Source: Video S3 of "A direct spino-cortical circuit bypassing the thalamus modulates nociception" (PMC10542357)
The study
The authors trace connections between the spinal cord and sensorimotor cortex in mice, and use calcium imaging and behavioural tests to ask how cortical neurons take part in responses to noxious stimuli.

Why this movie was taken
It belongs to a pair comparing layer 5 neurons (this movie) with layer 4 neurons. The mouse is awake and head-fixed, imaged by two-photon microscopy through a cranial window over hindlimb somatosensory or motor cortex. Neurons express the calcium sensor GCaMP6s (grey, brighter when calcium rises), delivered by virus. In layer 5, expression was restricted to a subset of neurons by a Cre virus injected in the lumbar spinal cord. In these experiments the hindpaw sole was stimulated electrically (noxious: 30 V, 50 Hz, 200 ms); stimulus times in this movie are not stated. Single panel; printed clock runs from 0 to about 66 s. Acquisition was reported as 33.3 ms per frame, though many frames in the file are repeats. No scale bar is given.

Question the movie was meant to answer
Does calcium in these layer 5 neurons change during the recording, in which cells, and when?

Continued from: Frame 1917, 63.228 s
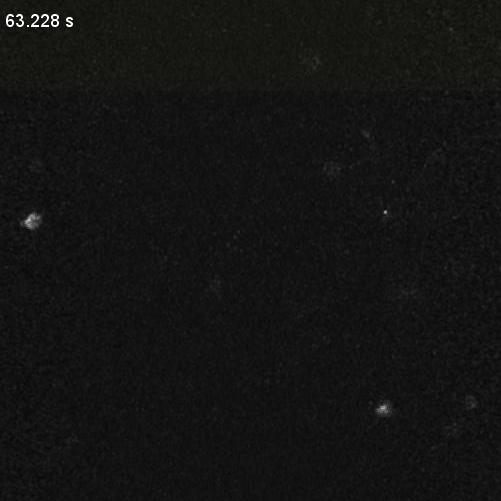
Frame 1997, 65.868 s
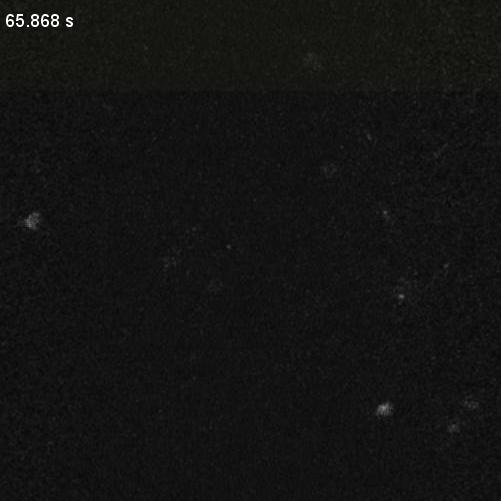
The left-of-centre neuron responds to one last probable hindpaw stimulus as the recording ends. The upper band flashes at 64.812 s, when its soma is just visible together with the small spot above and left of it; it is brightest near 65.1 s, dimmer at 65.5 s and faint by 65.9 s. This peak is about half that of the first response. The spot's repeated return with the soma favours a dendrite of the same cell. The faint soma and process midway toward the lower-right neuron rise too, so this pair has now followed most flashes.

The neuron below the right-hand cell lights up at 65.1 s, about a quarter of a second after the flash, with thin processes, and weakens by 65.9 s. This supports stimulus-linked input, despite its off-schedule events.

The far-left neuron starts to fade near 64.4 s, before the flash, and falls further to about half by 65.2 s; the stimulus may deepen a decline already under way. Overall, one neuron follows the stimulus every time, a few weaker or later elements follow it often, one bright cell tends to dim, and the rest change on their own schedules.

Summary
These layer 5 neurons are probably corticospinal cells projecting toward the lumbar cord. Spikes open calcium channels and brighten GCaMP6s, and the signal fades as calcium is cleared and released from the sensor. Thirteen marker flashes run from 0.4 to 64.8 s, about 5.4 s apart, each lasting about as long as a 200 ms train. They are probably hindpaw stimuli.

The left-of-centre neuron rises with all 13 flashes, usually within the flash or the next 0.15 s. It peaks at about 0.3–0.5 s and loses half its signal about 0.6 s later, suggesting a short spike burst. A small spot above it, and a faint soma with a process midway toward the lower-right neuron, also tend to rise. The neuron below the right-hand cell lights up about 0.3–0.7 s after eight flashes, but after 40 s it also fires at other times. The far-left neuron falls, by about 30% on average, after all nine flashes at which it was bright.

Other cells follow different schedules. The right-hand neuron is active from 0.7 to 5 s and from about 35 to 50 s; the upper-right and uppermost neurons burst together near 47.6 s, before a flash. Several of these episodes coincide with larger tissue shifts, suggesting movement or arousal. Late on, the lower-right neuron fades while the soma to its left brightens.

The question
Yes. Calcium changes in many of these neurons. One follows the markers every time, a few weaker or later elements follow them often, one tends to dim, and the others change on their own.

Timing is clear, because the flashes are in the movie. That they mark noxious stimulation is inferred. Focal motion still clouds some weak signals, mainly around 35–48 s, but several resting structures stay nearly constant, so a general focal drift does not explain the main changes. In the paired layer 4 movie, the same timing test picks out little more than chance among about 90 sampled cells. That hints at stronger locking in layer 5, but one movie each cannot establish a layer difference, and without weaker stimuli noxious specificity is untested.

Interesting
First, the left-of-centre neuron responds every time, but its peak falls to about half by the end, while its resting signal remains low. This may be partial adaptation, though slow movement of the cell in depth could contribute. Confidence in the timing is high, in the adaptation moderate. Longer gaps between stimuli, touch and graded shocks would test it.

Second, the far-left neuron's dips suggest that the stimulus suppresses ongoing firing in some output cells, perhaps through local inhibition. In other work, corticothalamic layer 6 activity strongly suppresses layer 5, and silencing layer 5 increases sensitivity [PMC10209111], so such a dip could matter for pain gain. Confidence is moderate: its signal also falls at other times, including just before the last flash. Recording spikes, and a calcium-independent label to exclude motion, would test this.

Third, the neuron below the right-hand cell responds later than the left-of-centre one and becomes spontaneously active midway through. It may receive recurrent or movement-related input. Confidence is moderate for the lag and low for its cause. Paw video or EMG, shuffled stimulus times and multi-plane imaging would help.

